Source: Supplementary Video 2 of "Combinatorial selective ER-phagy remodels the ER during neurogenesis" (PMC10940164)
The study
The authors turn human embryonic stem cells into neurons in culture (induced neurons, made by NGN2 expression) and study how the endoplasmic reticulum (ER) changes during this process, and what autophagy and individual ER-phagy receptors (ER proteins that can bind ATG8 proteins such as LC3B) do in it.

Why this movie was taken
To look at one receptor, FAM134C, together with an autophagosome marker in living neurons at day 30 of differentiation. Lentivirus was used to express FAM134C-GFP (green, ER-phagy receptor) and mCherry-LC3B (magenta, autophagosome marker). No mutation or drug is stated for this movie. The same field is shown in three panels: left, merge; middle, mCh-LC3B; right, FAM134C-GFP. Circles were added by the authors to mark structures of interest. Spinning-disk confocal; the methods give one image every 30 s for 30 min for such recordings, but this file has 21 frames and no printed clock, so its exact timing is unsure. Playback 2 frames per second. Scale bar 10 µm.

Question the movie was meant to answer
How are the FAM134C and LC3B signals arranged relative to each other in neuronal projections, and how does each behave over time?

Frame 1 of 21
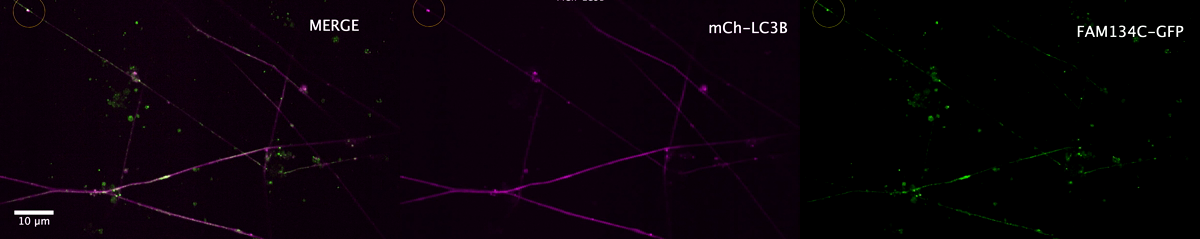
These are projections of day-30 induced neurons, with cell bodies out of view. Axonal ER normally runs through such processes as fine, continuous tubules. FAM134C sits in that membrane through a curvature-favouring reticulon-type domain, and its cytosolic LIR motif can bind lipidated LC3B, linking a piece of ER to a forming autophagosome. In other neurons, autophagosomes often form in the distal axon and are carried by dynein toward the soma, where lysosomes degrade the cargo. The recording asks whether FAM134C gathers where LC3B does, and whether the two then stay or travel together.

At this moment most LC3B appears unconcentrated: mCh-LC3B fills the neurites smoothly, as expected for a largely cytosolic pool, with only a few compact accumulations. FAM134C-GFP instead forms faint, beaded threads along the same neurites, consistent with thin ER, plus brighter local concentrations. In the circled thin neurite, one punctum carries both markers, making it a candidate ER-phagy autophagosome. Its retained GFP suggests it is not yet strongly acidified, since acid quenches GFP more than mCherry. One frame cannot separate engulfed ER from ER merely touching an autophagosome. Many FAM134C-GFP clusters lie off any visible neurite and lack LC3B; these are probably cell debris.

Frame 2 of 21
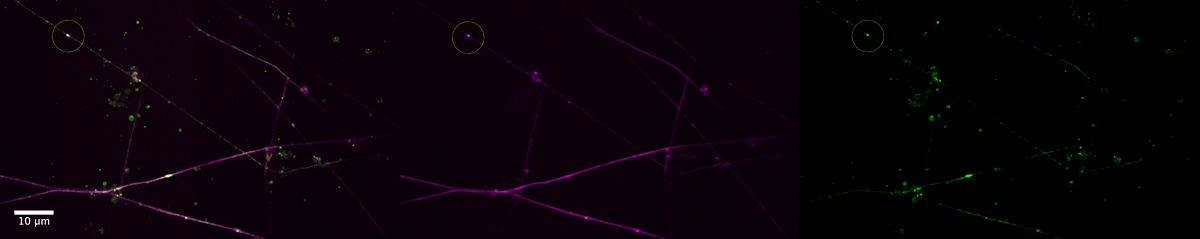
The circled compartment is being carried along its thin neurite, with FAM134C and LC3B moving as one unit. It has shifted roughly 12 µm, and the two markers still coincide. If frames are 30 s apart, that is about 0.4 µm/s net, far too fast and directed for diffusion of an organelle this size and within the range of motor transport on microtubules. Shared movement argues against a chance crossing and favours FAM134C-bearing ER membrane inside or firmly attached to an autophagosome. Dynein is the likely motor, but with no soma in view, retrograde direction cannot be confirmed.

The bulk ER does not move with it: FAM134C threads persist along the neurites, and the elongated FAM134C-rich patch in the thick neurite stays nearly in place. One thread in another neurite looks brighter and more continuous, perhaps from ER redistribution or just a focus change. Off-neurite FAM134C clusters have stayed put, consistent with debris.

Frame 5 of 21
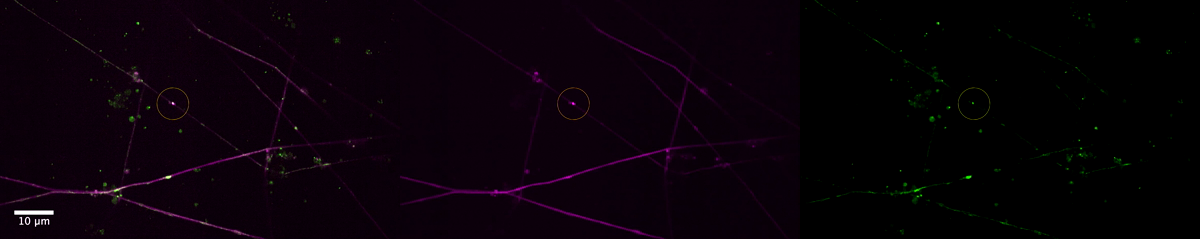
The FAM134C–LC3B compartment keeps travelling the same way along its thin neurite, covering roughly 30 µm in three steps of about 12, 9 and 11 µm without a visible reversal. At 30 s per frame that averages about 0.35 µm/s, so one motor type probably dominates, as with dynein on mature axonal autophagosomes in other neurons. The shortest step ends at the cluster beside the neurite that contains both markers. The compartment then emerges still compact, and the cluster stays behind, so it may have slowed briefly there but did not stop for long.

Both markers persist together throughout, strengthening the case for ER membrane carried as cargo. FAM134C-GFP looks weaker in the compartment now while LC3B stays bright; acidification could do this, but so could focus, and one frame cannot decide. The compartment now lies beside a previously stationary, LC3B-rich spot, so passing and fusion cannot yet be told apart. The FAM134C-rich patch in the thick neurite remains parked.

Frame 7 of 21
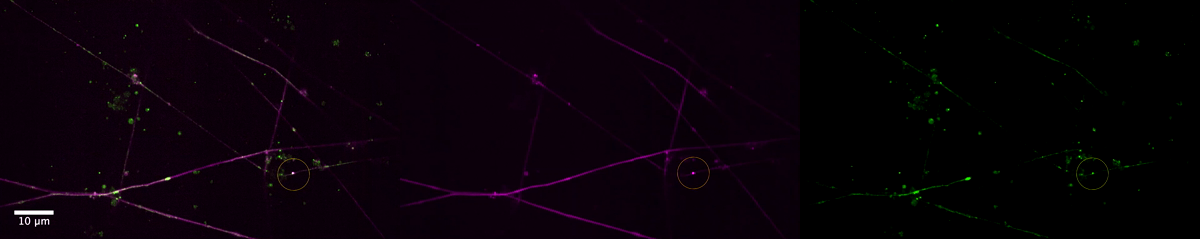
The FAM134C–LC3B compartment speeds up, covering roughly 20 and then 16 µm in two steps with no visible reversal. At 30 s per frame that is about 0.5–0.7 µm/s, nearly double its earlier average and still within microtubule motor range; fewer pauses probably explain the gain. It passes the crossing with the thick neurite without switching onto it, then appears to follow its own thin process around a bend near the debris. The two markers stay within about 0.4 µm of each other, so they still move as one unit.

The stationary LC3B spot it lay beside remains behind, so that encounter was passing, not complete fusion. FAM134C-GFP is still clear in the compartment, which weakens the suggestion of acidification and makes focus a likelier cause of the earlier dimming.

A second, fainter carrier now follows far behind on the same neurite, advancing about 7 µm the same way. It is an LC3B punctum without detectable FAM134C, although the compartment ahead shows both. The same track therefore seems to serve autophagosomes with different ER content, though a weak FAM134C signal could be missed. The FAM134C-rich patch in the thick neurite stays parked.

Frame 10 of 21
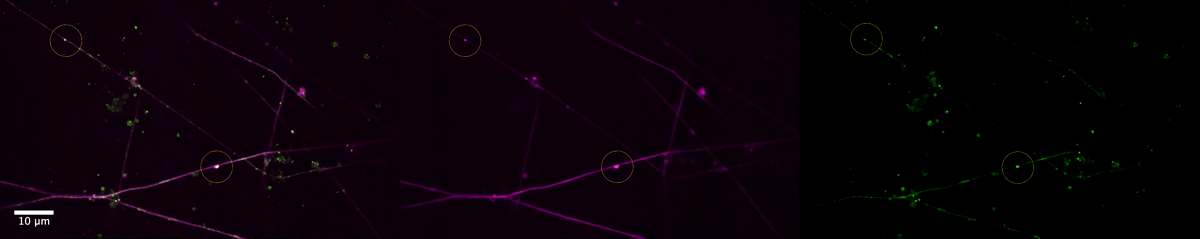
Two more FAM134C–LC3B compartments join the traffic, so the first was not an isolated case. The first advances about 18 µm along its thin process, dim in both markers, then is no longer detected; focus or exit is likelier than GFP quenching alone.

A brighter, distinct compartment, visible while the first is still present, runs the opposite way down the thick neurite's branch, through the crossing and into the main shaft, in steps of about 12 and 23 µm (0.4–0.75 µm/s at 30 s per frame). A third enters on the first one's original neurite and moves about 12 µm in the same direction. Ahead of it, the trailing LC3B carrier without detectable FAM134C keeps going the same way, slowing to about 2 µm in its last step as it reaches the cluster beside the neurite. Traffic in this neurite thus runs mainly one way, with and without FAM134C; opposite directions in different neurites probably reflect different axon orientations rather than different motors.

The parked FAM134C patch abruptly loses about half its signal before the incoming compartment reaches its site, while the cluster and threads beside it stay bright. Local ER dispersal or departure therefore fits better than defocus. An LC3B swelling on another neurite regains the brightness it had at the start after several dim frames, so this is recovery, perhaps of focus, rather than new accumulation.

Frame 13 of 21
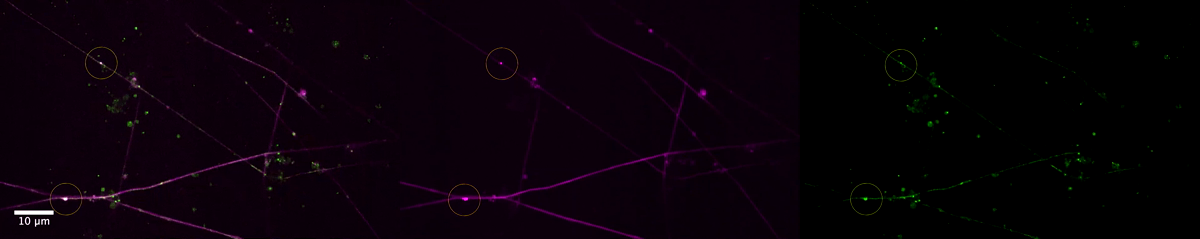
The two FAM134C–LC3B compartments now behave differently, though each keeps both markers. The one in the thick neurite covers about 23, 10 and 8 µm in successive steps (roughly 0.75 falling to 0.3 µm/s at 30 s per frame) without reversing. It slows where neurites converge, overlaps a stationary cluster there, then leaves compact while the cluster remains. Crowding or a shift in microtubule tracks could cause the slowing, but neither is visible.

The third compartment runs about 12 µm along its thin neurite, backs up about 3 µm, then advances about 2 µm. Transport there is therefore biased but reversible, perhaps because kinesin opposes dynein or the compartment briefly tethers. FAM134C follows LC3B through the reversal, further supporting a physical association.

Ahead of it on the same neurite, the LC3B carrier without detectable FAM134C leaves the cluster and runs about 11 and then 20 µm, passing the stationary LC3B spot, until it can no longer be picked out near the bundle crossing. It moves on while the third compartment reverses, so the pause belongs to one cargo, not to the whole neurite. A bright LC3B punctum lacking FAM134C also becomes clear on an upper neurite. LC3B carriers thus differ in ER content.

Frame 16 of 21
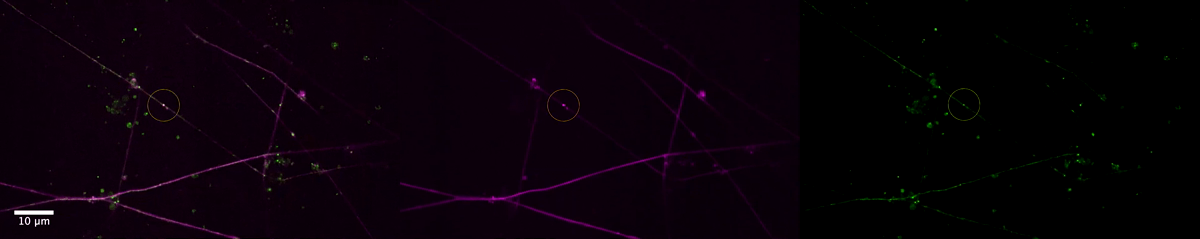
The third FAM134C–LC3B compartment resumes sustained forward transport along its thin neurite, with steps of about 4, 6 and 10 µm (roughly 0.1 rising to 0.3 µm/s at 30 s per frame). Its earlier reversal was therefore a brief interruption, perhaps a tug-of-war or tether that one motor type has now overcome. It reaches the stationary cluster beside the neurite, then leaves compact and carrying both markers, much as the first compartment did, so neither merged fully with that site. Its FAM134C-GFP drops and then partly returns while LC3B holds, arguing against steady loss by acid quenching.

Far ahead, an LC3B punctum without detectable FAM134C appears beyond the bend, where the LC3B-only carrier would be expected, then is lost; it probably completed the same route. The brighter compartment moves another 12 µm or so, regaining speed beyond the convergence, follows one of the two diverging processes and is gone in the next frame, most likely because it left the field. The "thick neurite" now looks more like neurites bundled together than one axon; each compartment would then keep to its own process.

On an oblique neurite, FAM134C newly concentrates in the current frame about 7 µm from a parked spot that carries both markers. LC3B does not rise there, so this looks like local ER gathering rather than an arriving autophagosome. Meanwhile the beaded FAM134C threads remain along the neurites.

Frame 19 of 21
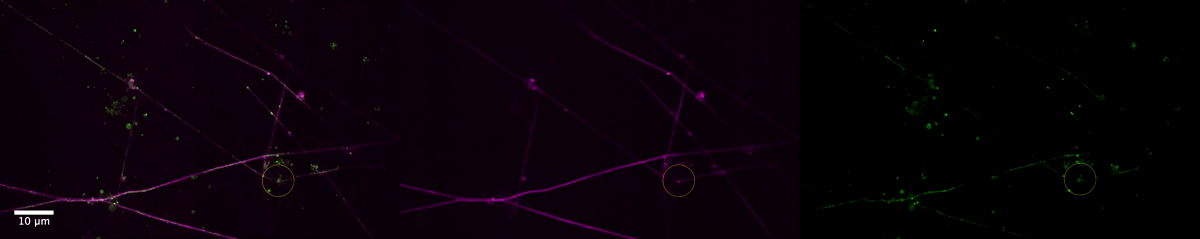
The third FAM134C–LC3B compartment now makes a sustained run, advancing about 15, 11 and 11 µm without a visible reversal (roughly 0.5 then 0.35 µm/s at 30 s per frame). It starts just behind the stationary LC3B spot that the first compartment also passed, and the spot stays put as it goes by. Bulk flow should carry both, so motors must be engaged on one and not the other; the parked spot is probably tethered.

At the thick bundle, the compartment crosses over and continues along its own thin process around the bend, repeating the first compartment's route. This supports transport within one neurite rather than switching between touching axons. FAM134C-GFP is faint at the crossing and hard to separate from nearby debris afterwards, so continued co-transport is likely but less certain there.

On the oblique neurite, the parked double-positive spot abruptly loses most of its FAM134C-GFP within one frame and does not recover, while its LC3B barely changes and nearby FAM134C structures stay bright. Defocus would dim both, so acid quenching of GFP in a maturing autophagosome, or FAM134C leaving the site, fits better. The newer FAM134C concentration nearby persists.

An LC3B punctum appears on an upper neurite only in the current frame; arrival, formation or focus could explain it.

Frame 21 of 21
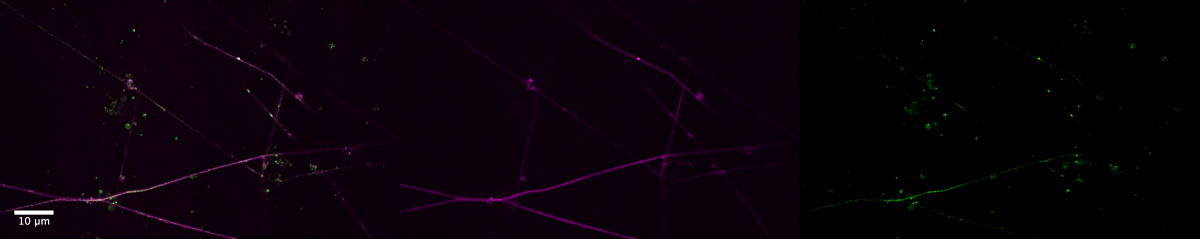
The third FAM134C–LC3B compartment makes one more fast run before it is lost. It advances about 16 µm along its thin process (roughly 0.5 µm/s at 30 s per frame), past the neurite crossing beyond the debris. FAM134C and LC3B clearly coincide there, removing my earlier doubt about co-transport around the bend. It then disappears in both channels, as the first compartment did on this process, so loss of focus or exit is likelier than GFP quenching.

On the upper neurite, the LC3B punctum seems to advance about 5 µm to a junction with another neurite, now with clear FAM134C, while a fainter LC3B punctum without clear FAM134C appears behind it. Only one bright double-positive punctum then remains, between those sites: either the first reversed about 14 µm or the second advanced about 9 µm. Its strong FAM134C matches the first better, so a reversal is somewhat likelier.

The parked spot on the oblique neurite keeps its LC3B but still lacks strong FAM134C, so that loss was not a flicker, while the newer FAM134C concentration beside it stays bright. FAM134C in the thick bundle varies along its length without travelling. Overall, a diffuse FAM134C pool stays along the neurites, while a few compact FAM134C–LC3B units move, consistent with autophagosomes carrying ER; delivery to lysosomes is not shown.

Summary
In these projections of day-30 neurons, FAM134C marks ER that stays in place as faint, beaded threads, while LC3B is mostly diffuse and presumably cytosolic. Against this background, a few compact compartments carry both markers and move over long distances, and some LC3B carriers move without detectable FAM134C. Times assume 30 s per frame, so the movie spans about 10 min.

The first double-positive compartment ran along a thin neurite from frame 1, was last seen in frame 8 (3.5 min), and passed a stationary cluster and an LC3B spot. A second, brighter one travelled the opposite way through the thick bundle in frames 8–14 and had left by frame 15 (7 min). A third entered the first one's neurite in frame 9 (4 min), briefly reversed around frames 11–13, then ran on until frame 20 (9.5 min). Between the first and third, a fainter LC3B carrier with no detectable FAM134C apparently took the same route (frames 6–14; not resolved at the bundle crossing in frame 13).

Runs at roughly 0.3–0.75 µm/s fit microtubule motors, probably dynein, as known for axonal autophagosomes (PMC10304398). The likely function is carrying ER fragments toward lysosomes, but neither the soma nor degradation was seen.

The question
The movie answers this partly, though the arrangement is clear. FAM134C and LC3B coincide in discrete puncta within neurites, while much FAM134C lies in threads or off-neurite clusters without concentrated LC3B. The double-positive puncta move as single units: the first in frames 1–8 (FAM134C faint in the last), the second in frames 8–14, and the third in frames 9–20 (FAM134C faint in frames 18–19), including through its reversal. The FAM134C threads do not travel with them. Overlap is not universal: LC3B puncta lacking detectable FAM134C moved along the first neurite and appeared on an upper one. The movie does not show whether FAM134C is inside the autophagosome or on its surface, how these compartments form, or whether their cargo is degraded.

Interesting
First, three carriers, one without detectable FAM134C, apparently took the same route in the same direction along one thin neurite, while another moved oppositely in the bundle. This could reflect differing axon orientations rather than different motors. I am confident of the directions but not the cause; following single neurites to their somas, plus dynein inhibition, would test it.

Second, moving compartments passed stationary LC3B-positive sites and left compact, and one reversed briefly while the carrier ahead ran on. Such sites could be tethered organelles, swellings or crowded ER contacts. Passing is fairly certain, though brief content exchange is not excluded; faster imaging with a lysosome marker such as LAMP1 would help.

Third, two parked FAM134C concentrations lost signal abruptly while their FAM134C-labelled neighbours stayed bright. One, in the bundle, where LC3B was only modestly raised, dropped by about half in frame 10 and faded further; ER dispersal is possible. The other, on an oblique neurite, lost most of its FAM134C between frames 17 and 18 but kept its LC3B. That could be acid quenching of GFP in a maturing autophagosome or release of ER. I am confident of both losses but not their cause; a pH-insensitive FAM134C tag, a lysosome marker and an LIR-mutant FAM134C could decide.

